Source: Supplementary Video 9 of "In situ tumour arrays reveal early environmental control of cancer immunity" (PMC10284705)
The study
The authors seed mouse pancreatic cancer cells (KPP) into laser-made pores in mouse ear skin, giving arrays of small tumours. They follow each tumour and its T cells by live fluorescence imaging and compare neighbouring tumours.

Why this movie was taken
It is one of a pair of epifluorescence movies of tumours from different immune classes; this tumour was classed as "immune-excluded", the class used for tumours with T cells mainly at the periphery. Immunodeficient mice (nude in the caption, RAG2-deficient in the methods) received tdTomato+ T cells (red). Tumour cells express the calcium sensor GCaMP6 (green, brighter when calcium rises), used as a readout of T cell attack. They also carry mTagBFP2, apparently not displayed; the white outline is probably the tumour surface segmented from it. One panel, anaesthetised mouse. The methods give one image per minute for 60-70 min, with analysis at day 8 after implantation; no clock is printed and the movie has more frames than this, so real time per frame is unsure. Scale bar 200 µm.

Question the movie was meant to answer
Does tumour-cell calcium signal change over time in this tumour, and if so how often and where relative to the T cells?

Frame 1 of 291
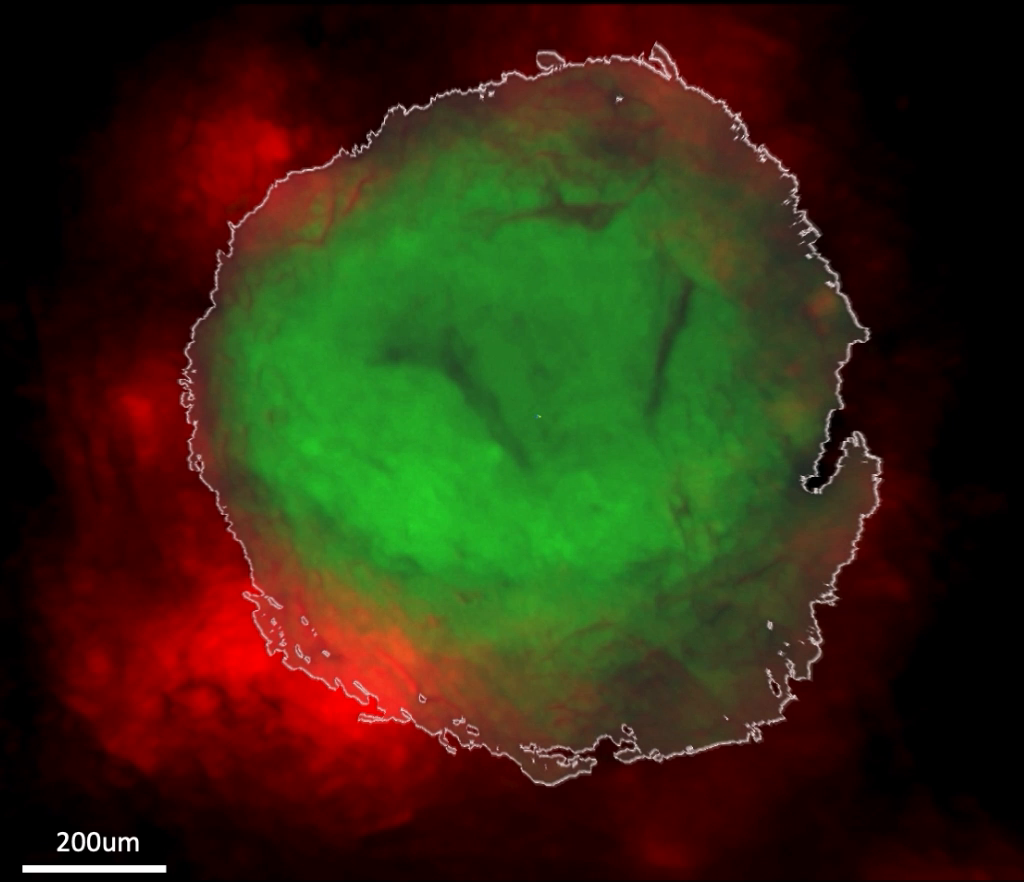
This is a mouse pancreatic tumour about 1 mm across, growing in ear skin whose host lacks its own T cells, so the tdTomato cells are the transferred T cells. A cytotoxic T cell must normally touch its target, recognise antigen and release perforin. Perforin pores let calcium into the tumour cell within seconds to minutes; the cell may reseal its membrane or, after enough hits, die. GCaMP6 should report such an attack as a transient local brightening, although tumour cells can also raise calcium on their own.

At the start, the T cells form an uneven collar in the surrounding skin, densest against one flank, where their signal crosses the tumour outline. The core shows little tdTomato, consistent with exclusion, though epifluorescence blurs depth, so T cells at the flank could lie over or under the tumour rather than within it. GCaMP6 signal is broad and smooth through the tumour body and weak at much of the rim. A single frame cannot separate resting calcium from sensor level or tissue thickness, so this is only the baseline. The dark clefts are perhaps folds or vessels. If attack requires contact, calcium flashes should be sparse and concentrated at the T cell-rich margin.

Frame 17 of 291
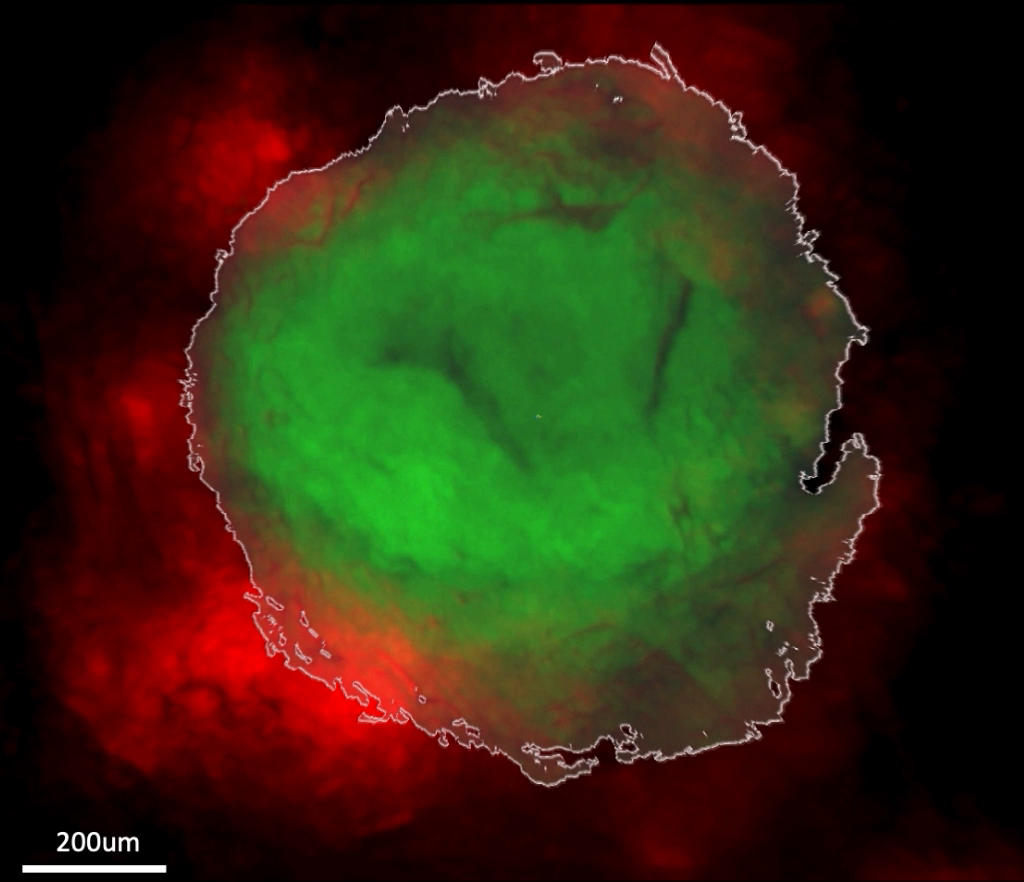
Most tumour cells hold their calcium steady over this interval, but a few cell-sized foci in the tumour body lose GCaMP6 signal. The clearest, about 30 µm across, sits beside the lower end of the central cleft: it was bright at the start and has dropped to roughly half its excess by frame 10, where it stays through frame 17. A fainter focus toward the flank away from the notch has largely gone. Each camera image is held for several frames (here 1-9, then 10-17), so the steady stretches are single time points and the fall is one step between samples. It probably reflects calcium being pumped out of the cytosol after a transient, although a dying cell that leaks its sensor would also dim, and the onset was not captured.

Neither focus lies in the dense T cell collar, which weakly counts against my expectation that flashes would cluster there. A lone T cell hidden by out-of-focus signal could be responsible, as could spontaneous tumour calcium signalling. The collar itself keeps its pattern, with no visible advance into the core, so exclusion holds over this interval.

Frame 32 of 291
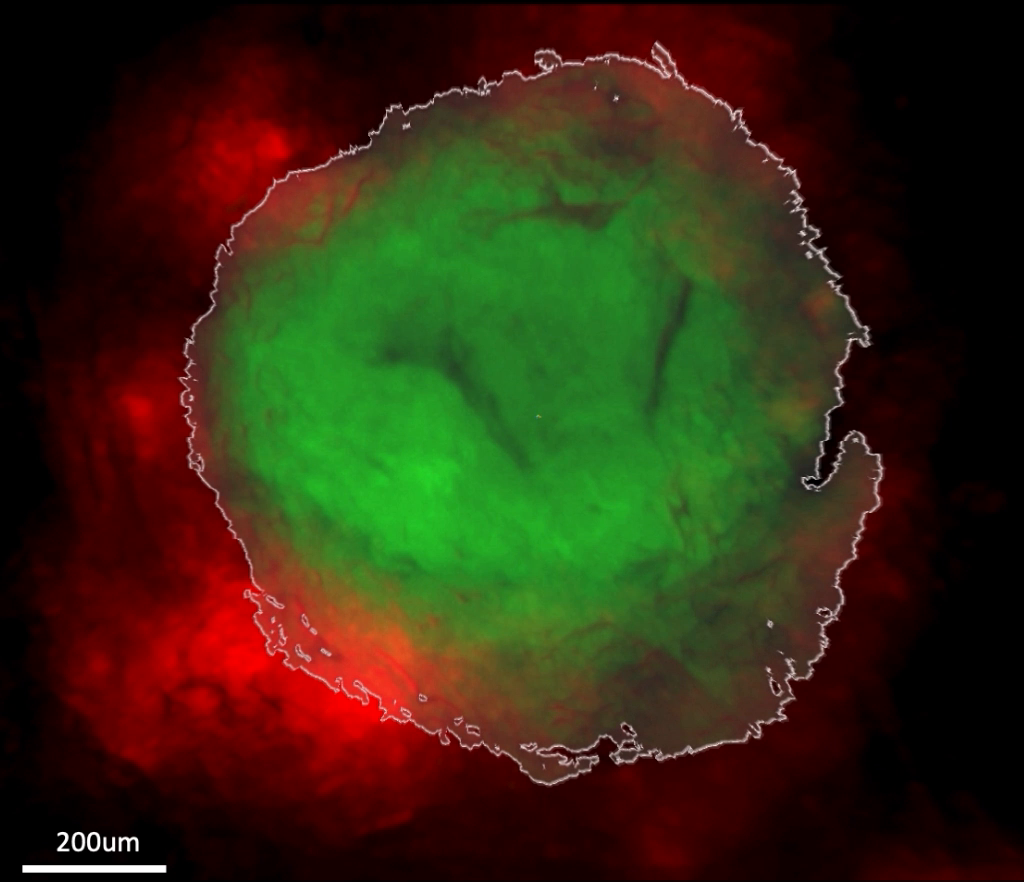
Two small groups of tumour cells raise calcium in turn while the rest stay steady. First, a cell-sized focus near the flank-facing edge of the bright body, roughly 130 µm inside the outline, shows stronger GCaMP6 signal at frames 18-24 and has about half that excess at frame 25. Then a patch between the central cleft and the T cell-rich flank rises in one step at frame 25 and is still raised now. Frames 25-32 repeat one camera image, so its persistence is not yet known. Surrounding texture keeps its sharpness, so a focus change is unlikely; both rises fit calcium entering one cell or a few neighbours, through perforin damage or the tumour cells' own signalling.

Both sites lie inside the visible T cell collar, and I can resolve no T cell touching them, so they do not settle whether attack is the cause. The focus that faded at the cleft has returned to the level of its neighbours. The tdTomato collar keeps its pattern without advancing into the core. Calcium events so far look few and local, as expected if most tumour cells remain out of T cell reach.

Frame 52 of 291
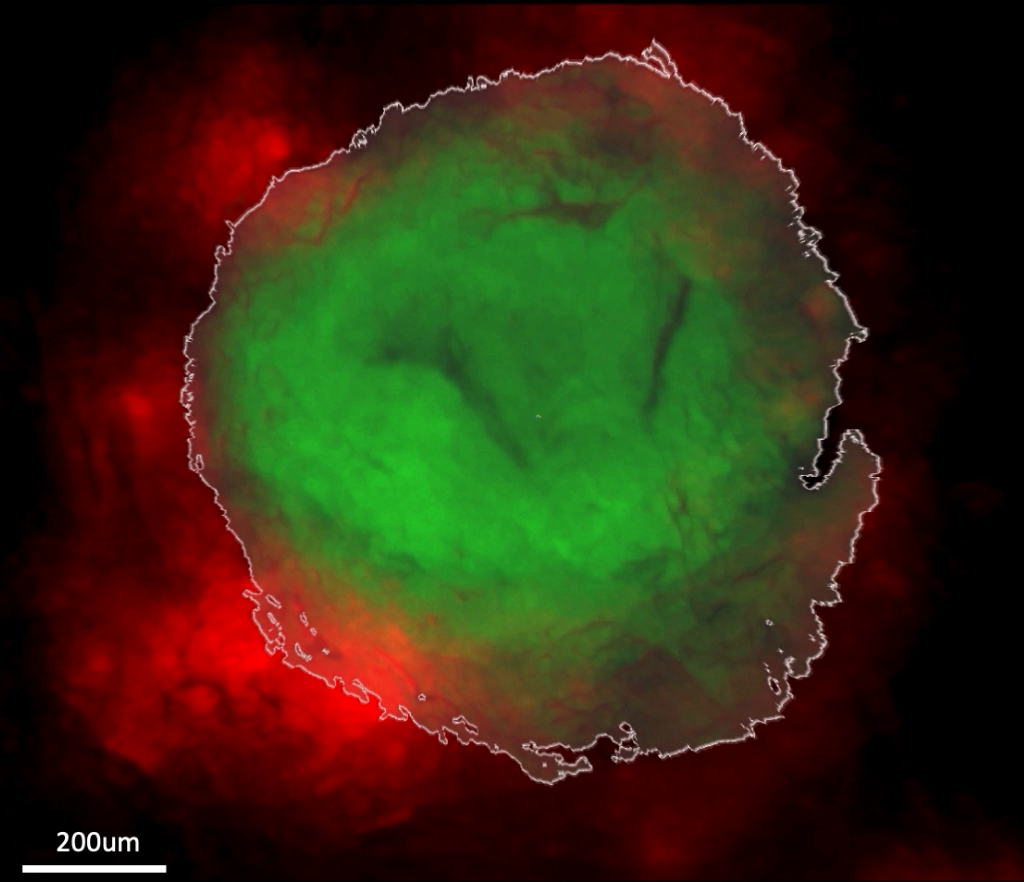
A group of tumour cells between the central cleft and the T cell-rich flank raises its calcium again, then clears it. The GCaMP6 patch weakens in the image held over frames 33-39, flares brighter and wider at frames 40-47 with extra foci nearer the flank, is weaker at 48-51, and has nearly sunk into its surroundings by frame 52. A separate cell-sized focus brightens at the same time point between the cleft and the upper T cell cluster, so events in two places coincide. Texture is no sharper across the body, so a focus shift is unlikely.

The main flare spans roughly 100 µm, so it probably involves several cells, although blur enlarges it. Repeated pulses in a cluster would fit calcium spreading between neighbours through gap junctions or released ATP, as in other epithelial cells, or successive perforin hits. The return to about the surrounding level suggests that calcium was pumped out rather than that cells burst, but it does not prove survival.

No T cell is resolvable at either site, and the tdTomato collar has not visibly advanced, so the trigger remains open.

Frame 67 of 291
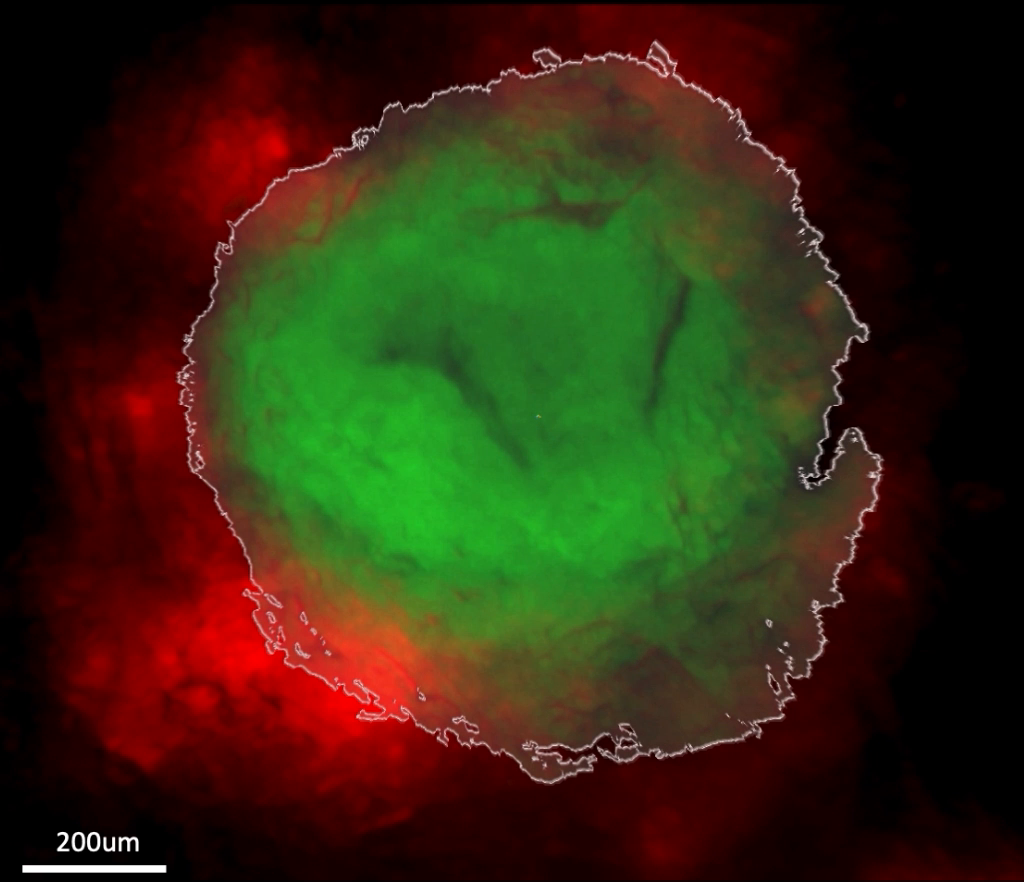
Most tumour cells hold their calcium steady through this interval, and the cluster that flared at frames 40-51 does not flare again. Its GCaMP6 signal stays close to its surroundings, so the earlier pulses look like a brief burst, not a regular oscillation. The cells there could be resting with refilled calcium stores, or whatever triggered them may have stopped.

Two weak events occur elsewhere. A small patch beside the central cleft, on the side facing the T cell-rich flank, is raised at frames 52-66 and about half as strong at frame 67; it lasts at least two camera images, so it is not a one-image flicker. A cell-sized focus between the cleft and the upper T cell cluster is raised at frames 52-58 only. Fine texture stays equally sharp throughout, which argues against refocusing. Both lie well inside the margin, about 330 and 170 µm, with no resolvable T cell beside them, so spontaneous signalling or a hit from a hidden T cell would fit.

The tdTomato collar keeps its pattern, with no visible advance into the core. Its density at the flank still brings no obvious calcium flashes in the adjacent rim, though GCaMP6 is weak there and small ones could be missed.

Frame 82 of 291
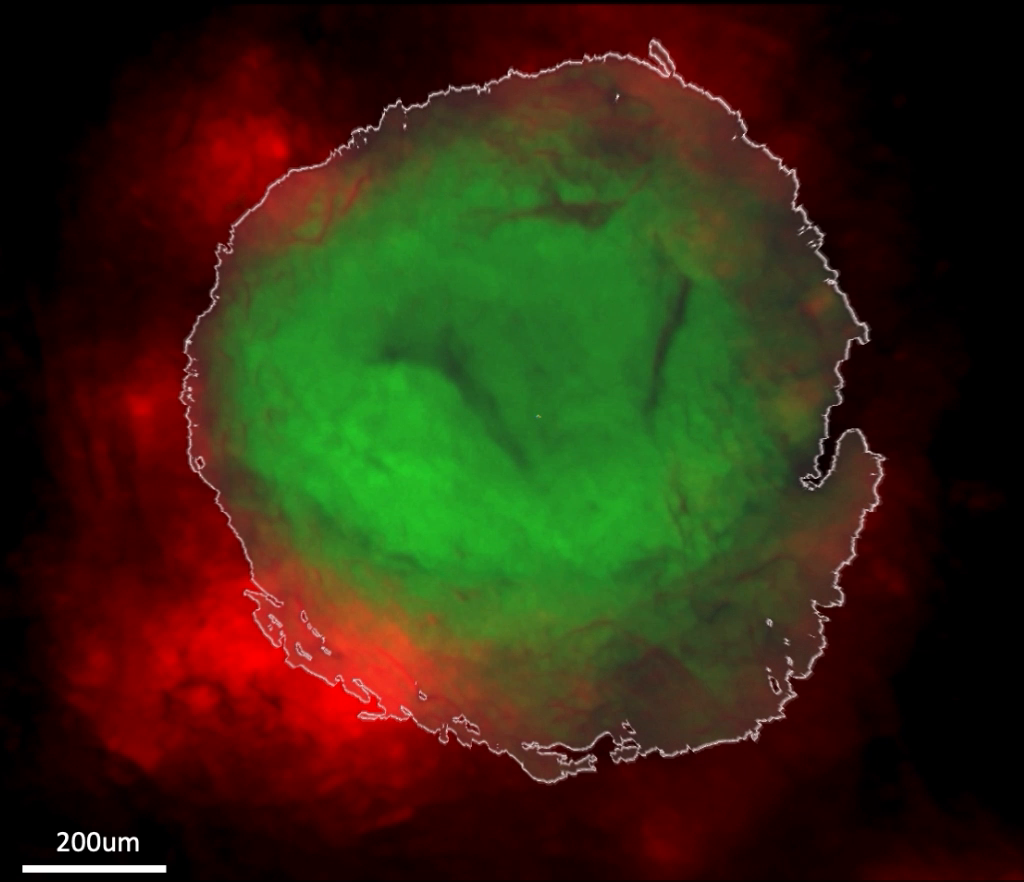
Tumour-cell calcium stays near its resting pattern through most of this interval, with small local rises toward the end. A cell-sized GCaMP6 focus appears at frames 75-81 between the central cleft and the long dark streak nearer the notch, deep in the tumour, and is largely gone at frame 82. At frame 82 a patch roughly 45 µm long brightens beside the upper end of the central cleft, with weaker foci in the bright body next to it. The tissue is no sharper than in the images before, so calcium entering a few cells is a better explanation than refocusing. The cluster that flared at frames 40-51 shows no comparable flare.

These foci again lie inside the visible T cell collar, at least 200 µm from the outline, with no resolvable T cell touching them. That extends the pattern of activity in the tumour body more than in the collar, where weak GCaMP6 signal limits detection. Spontaneous signalling or a hidden T cell both remain possible. The tdTomato collar shows no visible advance, so the T cells remain mainly peripheral.

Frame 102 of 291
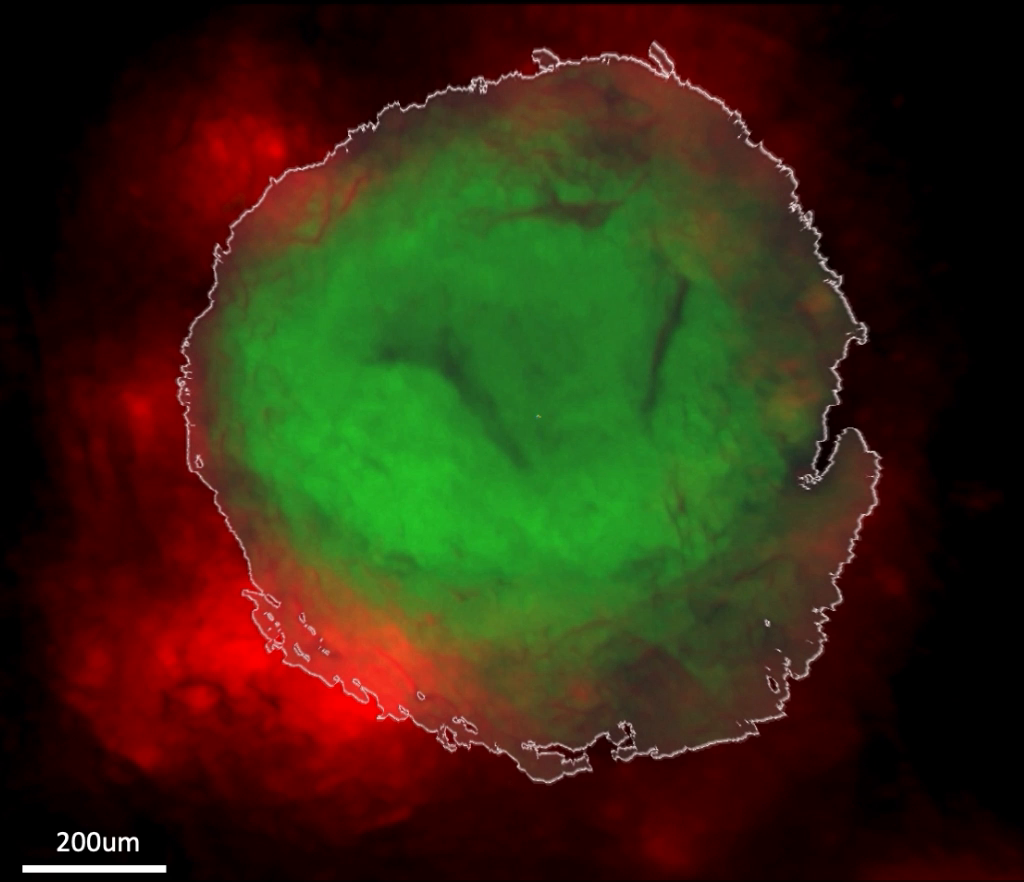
A small patch of tumour cells keeps its calcium raised beside the upper end of the central cleft. Its GCaMP6 signal stays high through frame 101, three successive camera images, and is only partly lower at frame 102. That persistence, without any change in tissue sharpness, supports a real calcium rise over a focus shift. It does not spread across the bright body.

Two further foci appear together at frames 98-101 and have mostly faded at frame 102: one, about 30 µm long, between the cleft and the upper T cell cluster, the other near the flank-facing edge of the bright body. They lie about 170 and 125 µm inside the outline. Each fits a brief pulse in one cell or a few neighbours. Their timing could be coincidence, or could mean a shared trigger that this sampling cannot resolve. No T cell is resolvable in contact with either.

The tdTomato collar keeps its pattern, with no visible advance. The flare at frames 40-51 remains the most extensive calcium event, and the dense T cells at the flank have not produced obvious repeated flashes in the adjoining rim.

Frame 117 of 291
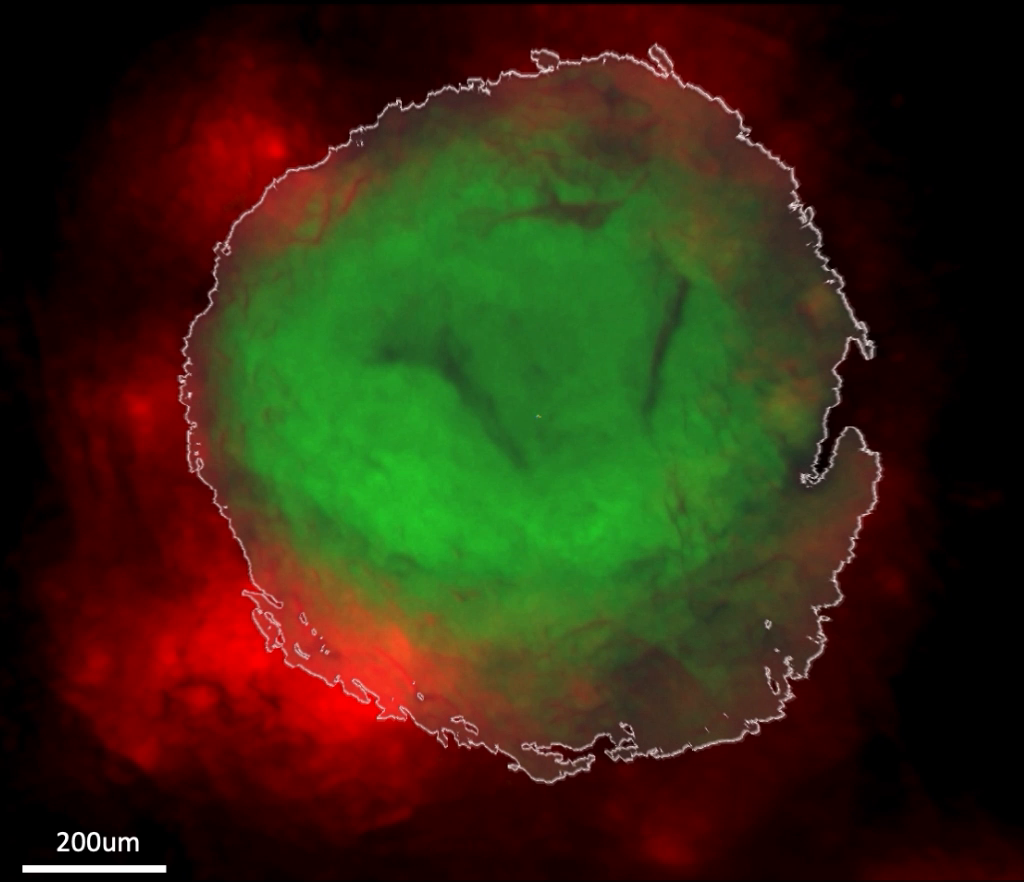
A small group of tumour cells at the edge of the bright body facing the densest T cells raises its calcium. A GCaMP6 focus about 30 µm long emerges there at frame 102, strengthens at frames 109-116 and has fallen to about a third at frame 117. It lies roughly 170 µm inside the outline, on the side toward the T cell-rich flank. That position fits a perforin hit better than the deep events did, but tdTomato is only just above core level there and no T cell is resolvable.

At frame 117 a second small patch brightens on the opposite side of the bright body, between the lower end of the central cleft and the notched side. Tissue sharpness does not change, so a modest local calcium rise is the simplest reading, and only later frames can show how long it lasts. It is far from the densest T cells. Meanwhile the patch beside the upper cleft returns toward its resting level.

The tdTomato collar keeps its pattern and does not visibly advance. The cluster that flared at frames 40-51 shows no comparable flare, which further supports a brief burst over a regular oscillation.

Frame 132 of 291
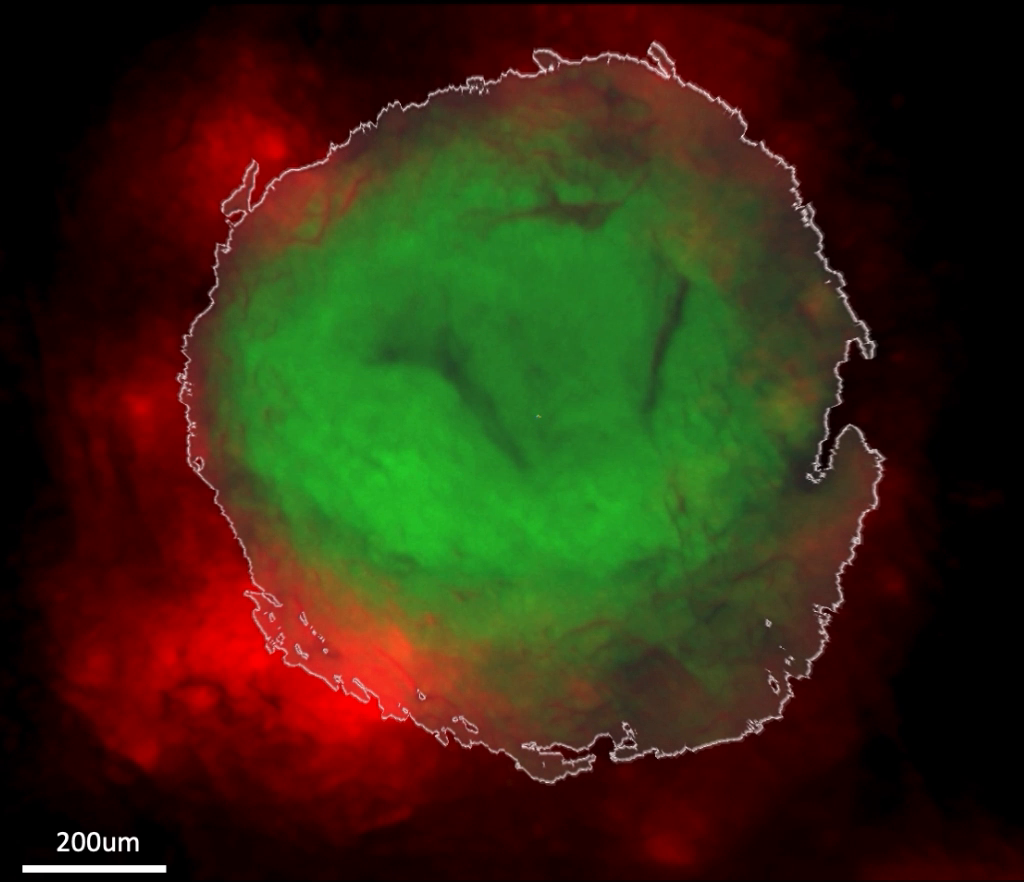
Tumour cells show no strong calcium flare over this interval. The patch that brightened at frame 117, between the lower cleft and the notched side, has fallen back close to its surroundings by frame 125. Nearby texture is unchanged, so I read it as a weak, short calcium rise that was cleared. Two other faint foci stand out at frames 125-132: one in the bright body, and one between the central cleft and the upper T cell cluster, at the same place as the focus of frames 52-58. Recurrence at one spot would fit an excitable cell or repeated hits, but both signals are weak.

The T cells keep their peripheral pattern, with no visible advance into the core. From frame 125 the tumour outline again includes a narrow loop beside the upper T cell cluster, as it briefly did at frames 48-51. It comes and goes abruptly with no tissue change, so it is a segmentation change rather than tumour growth or invasion.

Only small, scattered events have followed the burst at frames 40-51, and still smaller flashes in the dim rim could be missed.

